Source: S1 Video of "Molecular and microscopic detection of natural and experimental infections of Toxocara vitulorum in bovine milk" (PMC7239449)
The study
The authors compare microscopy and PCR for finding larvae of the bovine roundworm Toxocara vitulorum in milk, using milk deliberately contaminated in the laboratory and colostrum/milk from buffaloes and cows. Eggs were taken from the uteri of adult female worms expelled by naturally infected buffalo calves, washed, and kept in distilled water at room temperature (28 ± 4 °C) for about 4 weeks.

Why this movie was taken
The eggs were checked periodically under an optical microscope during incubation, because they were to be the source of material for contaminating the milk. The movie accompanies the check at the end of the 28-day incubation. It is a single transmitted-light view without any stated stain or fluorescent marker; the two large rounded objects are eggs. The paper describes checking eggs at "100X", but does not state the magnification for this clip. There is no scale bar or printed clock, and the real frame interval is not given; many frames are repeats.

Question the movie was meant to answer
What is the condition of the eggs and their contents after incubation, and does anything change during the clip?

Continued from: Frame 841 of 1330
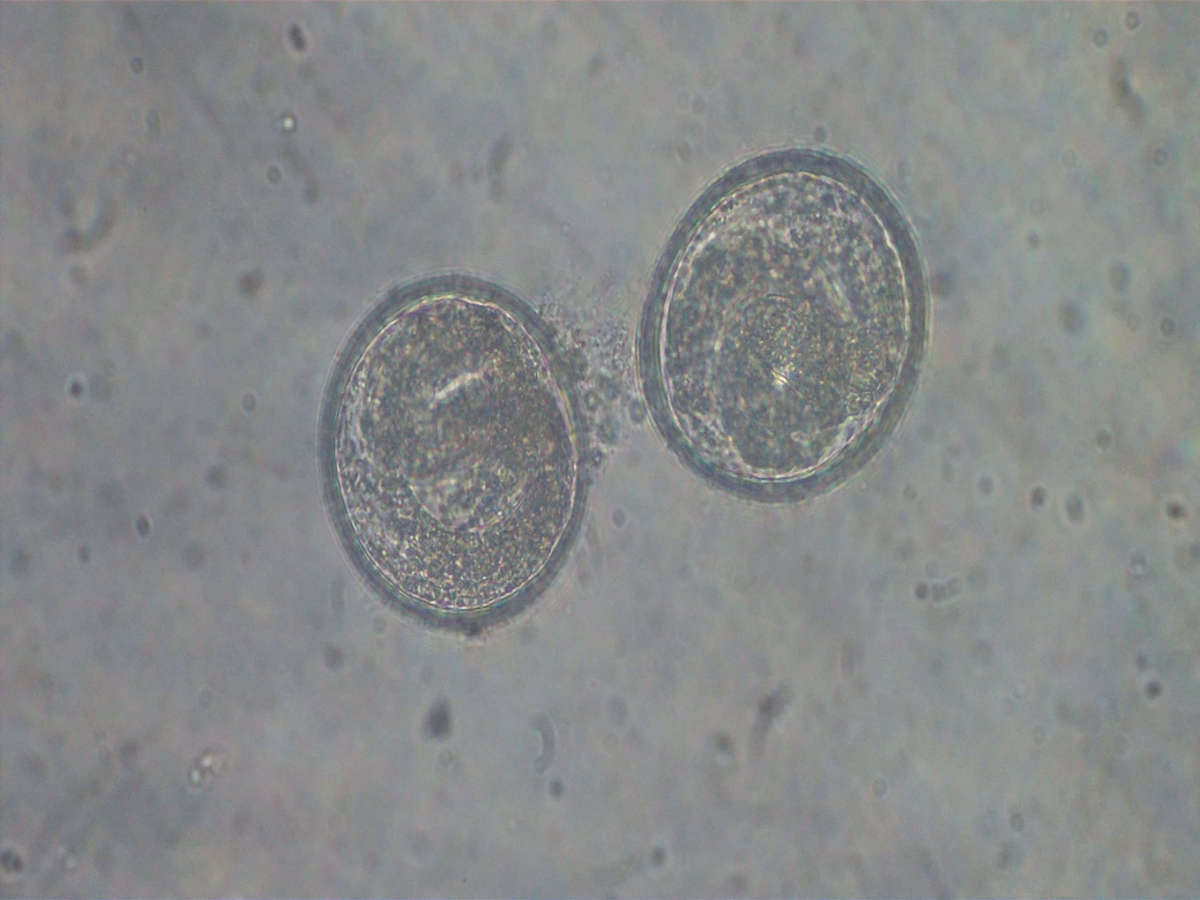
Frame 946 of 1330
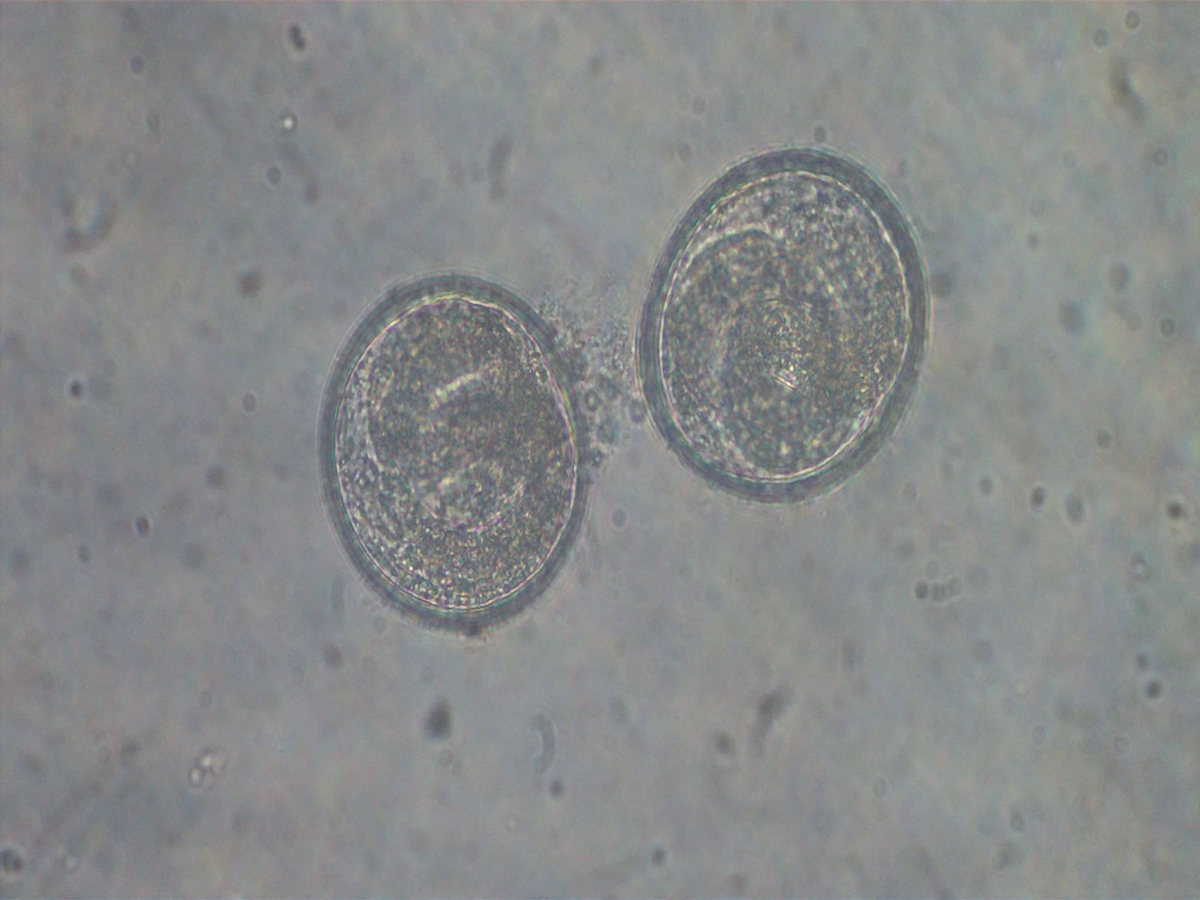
The larva in the egg with the star-shaped gap slows and comes nearly to rest, while its neighbour begins one of its stronger bouts. In the gap egg the outer loops first slide on, anticlockwise, by 1–2% of the egg's length on most sides. A smooth arch builds beneath the upper pole and then holds, while the vesicles near the lower pole become less distinct. In its neighbour, the bar dims and the lower rounded contour breaks up, with a curved flank margin clear toward the end. There the granules turn clockwise by about 1 degree late in the interval, moving roughly 0.6% of the egg's length.

Slow sliding by body-wall muscle explains both. The arch beneath the upper pole recalls the one seen by frame 550, but the granules around it are arranged quite differently, so the worm has not returned to its earlier pose. Opposite senses of turning, at different times and in shells that stay fixed, fit two worms working independently. The recurring smooth contours support intact, embryonated larvae.

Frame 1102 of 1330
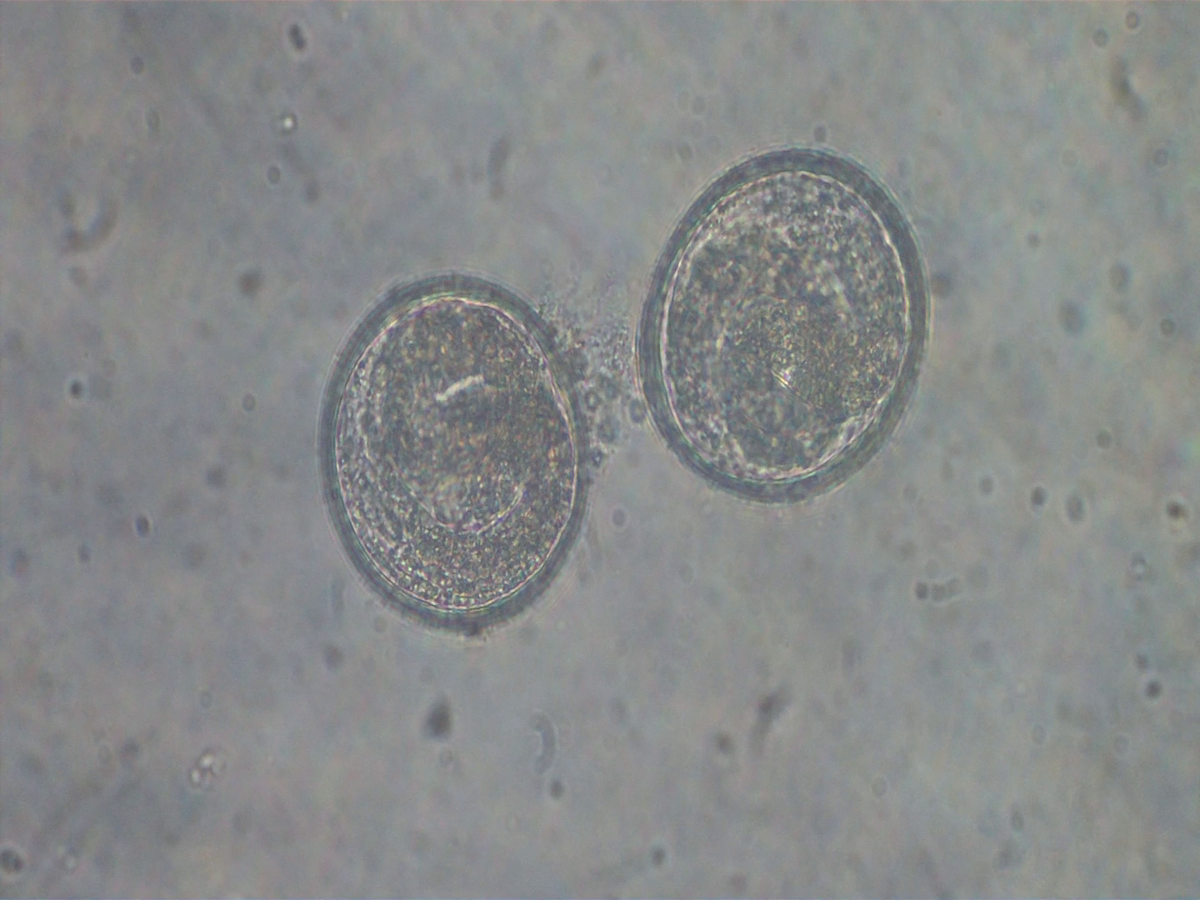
The larva in the egg with the star-shaped gap reverses, sliding its coils clockwise in this view for the first half of the interval before creeping back. Its outer loops retreat by about 1–2% of the egg's length. The smooth arch beneath the upper pole breaks up and vesicles show there instead, while a short cleft becomes clearer on the far flank and paler pockets open between body and shell near the lower pole. A loop drawn away from the shell would let perivitelline fluid fill those pockets. These features then mostly hold. In the neighbour, the bar brightens and narrows more gradually and the rounded contour below it regains a curved lower edge, with local shifts of its loops by about 1% of the egg's length.

A reversal is strong evidence for muscle, because passive settling after a jolt would run one way and die out. A worm confined this tightly can revisit similar postures, which probably explains why parts of the coil look familiar. The granules do not return to their arrangement of frame 718, and the shells stay steady, so recurring focus drift does not account for it.

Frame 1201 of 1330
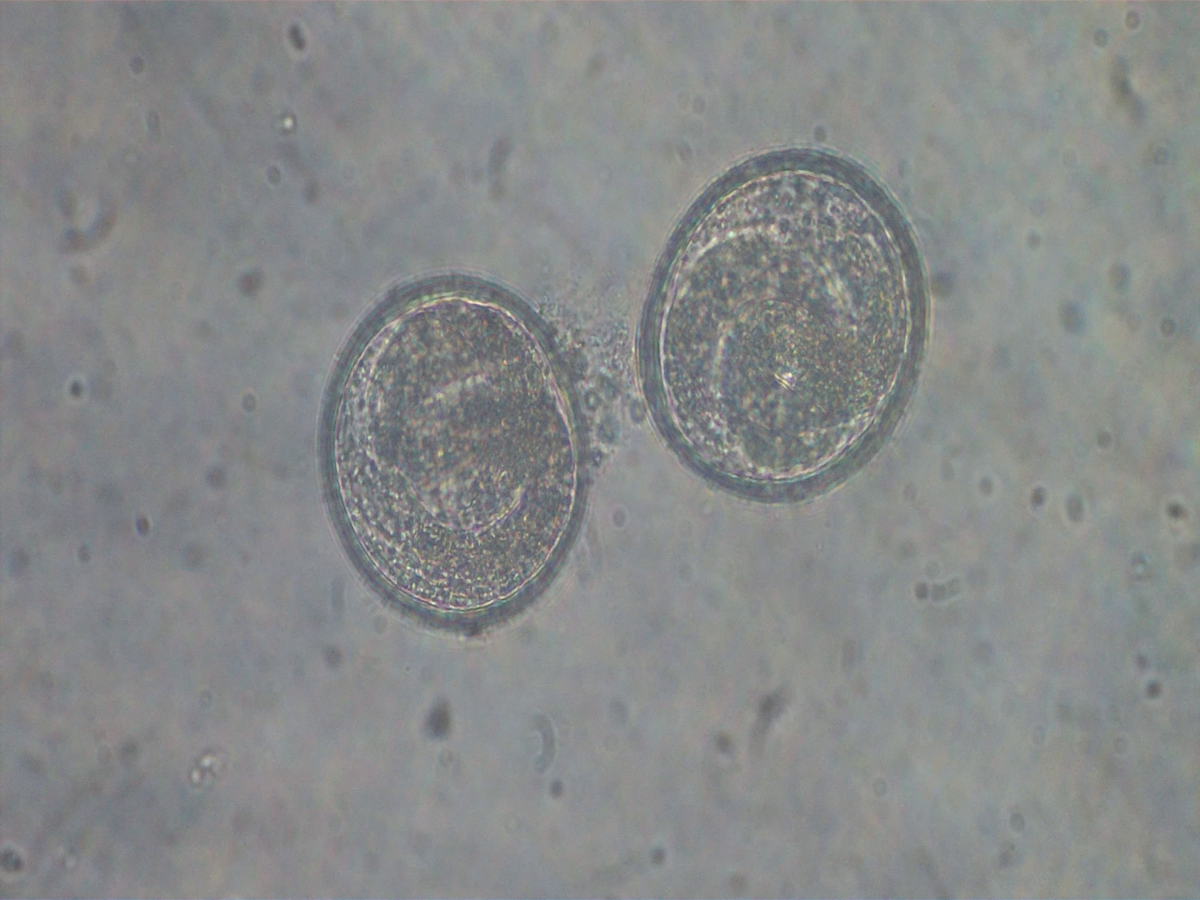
Both larvae move in this interval, in opposite senses. The larva in the egg with the star-shaped gap again slides anticlockwise, by about 1% of the egg's length: the smooth arch beneath the upper pole returns in the middle of the interval and then holds, the inner arc sharpens around the gap, and vesicles between the arch and the shell stand out. Its neighbour turns clockwise by about 1.4 degrees in the first half, one of its strongest bouts, with most loops shifting by nearly 1% of the egg's length. As it does so, its bar dims into a faint, longer arch, while the rounded contour below it keeps its place.

The overlap in time is probably chance, since the two worms were out of step in several earlier bouts and now turn opposite ways. Focus drift would not turn two bodies in opposite senses inside steady shells. The gap egg's arch resembles those of frames 550 and 946, yet the granule pattern around it matches neither closely.

The nested arcs fit one body loop lying within another, and so an intact, embryonated larva. Both shells remain closed.

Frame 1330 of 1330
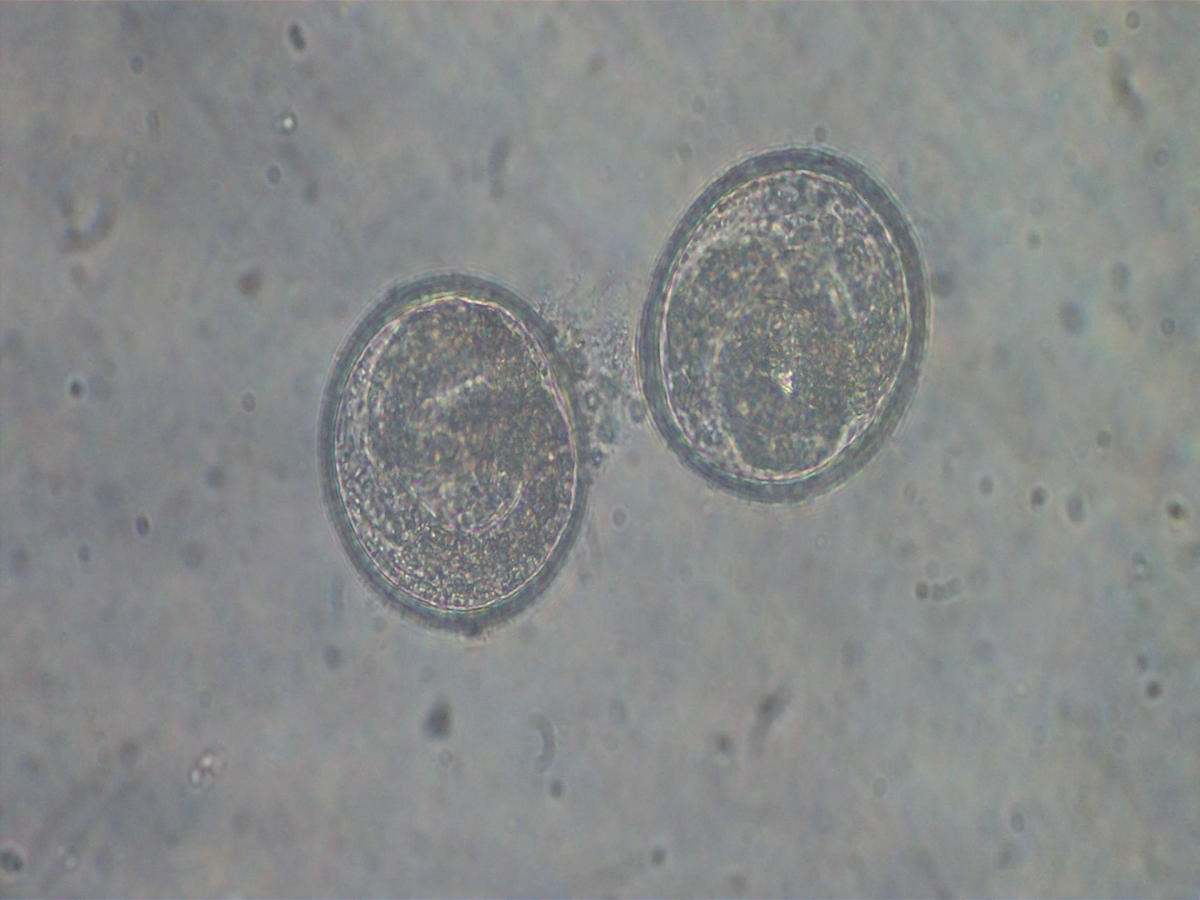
The larva in the egg with the star-shaped gap slides back clockwise and presses a loop toward the lower pole, and both larvae end the clip still enclosed in intact shells. Its loops retreat by about 1–2% of the egg's length. The arch beneath the upper pole fades stepwise into vesicle-filled space, while the cleft on the far flank sharpens early. Around mid-interval a curved body margin emerges near the lower pole, and it ends as a rounded granular loop close to the shell with paler pockets on either side. A loop pushed down by body-wall muscle would displace perivitelline fluid and vesicles in this way. This reverses the anticlockwise slide before frame 1201, so the worm is working back and forth.

The neighbour's faint arch shortens to a brighter bar as its outer loops rock back by about 0.5% of the egg's length. The shells and outside vesicles stay fixed throughout.

After 28 days, the folded contours support embryonation, and the independent movement of both bodies inside still shells shows that both larvae are very probably alive. Their stage and infectivity are not tested.

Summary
After 28 days in water, each *Toxocara vitulorum* egg probably encloses a folded, granular larva inside a thick, closed shell, and both larvae move. In ascarid eggs generally, the shell protects the larva but admits oxygen, and the larva lives on stored reserves. No clock is given, so times are frames.

Both eggs were shaken together around frames 13–25, and the focus was changed abruptly at about 187–190 and 376–385; larval movement cannot be read there. Outside those moments the shells and the vesicles between the eggs hardly change, while the granules inside travel along the body loops. The larva in the egg with the short bright gap is the more active. It slides mainly anticlockwise in this view up to about frame 900, with strong bouts at 10–106, 400–430 and 600–880, then reverses and works back and forth. The outer loops move by 2–5% of the egg's length in a strong bout. Its neighbour rocks by about 1% or less in most bouts, most clearly around 496–523, 920–955 and 1100–1140. Neither egg hatched.

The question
The movie answers it largely. Both eggs have intact shells and look embryonated: frames 190, 358 and 379 show continuous curved contours around granular loops, although no head, tail or complete cuticle can be traced.

The contents do change, and the main cause is larval movement. Granules circulate within one shell while the other egg's contents rest, the two bodies move at unrelated times, and they sometimes turn in opposite senses (1100–1140). Focus drift or a shared jolt would not do this. Refocusing, by contrast, changed both shells, both bodies and the outside vesicles together. In *Ascaris suum* tests, eggs with motile larvae are scored as live (PMC12567136), so both larvae are very probably alive. The movie shows no hatching and cannot establish larval stage or infectivity.

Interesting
1. The two larvae move independently although they share the same water, light and temperature. This could mean that each worm sets its own rhythm of rest and activity, and one may be more strongly quiescent. Confidence is high that they move independently, but low on the cause. Timed recordings of many eggs, with heat-killed eggs as controls and a warming step, would show how bouts are spaced and what prompts them.

2. Vesicles persist between the body and shell after apparent embryonation (frames 1, 379, 1330), and their pockets narrow and reopen as the gap-egg larva slides (718, 1330). They may be leftover yolk or lipid, or material released from the shell's inner layers. I am confident that they are there, but not of their identity. Lipid staining of gently opened eggs, or label-free Raman imaging across incubation, could identify them and show whether they are consumed.

3. Vesicular material between the eggs moved with them during the jolt (frame 16). It may be a sticky uterine coat that clumps eggs and helps them adhere to surfaces. Confidence is low, since simple debris would look similar. Protein and carbohydrate staining, and adhesion tests before and after removing the coat, would help.

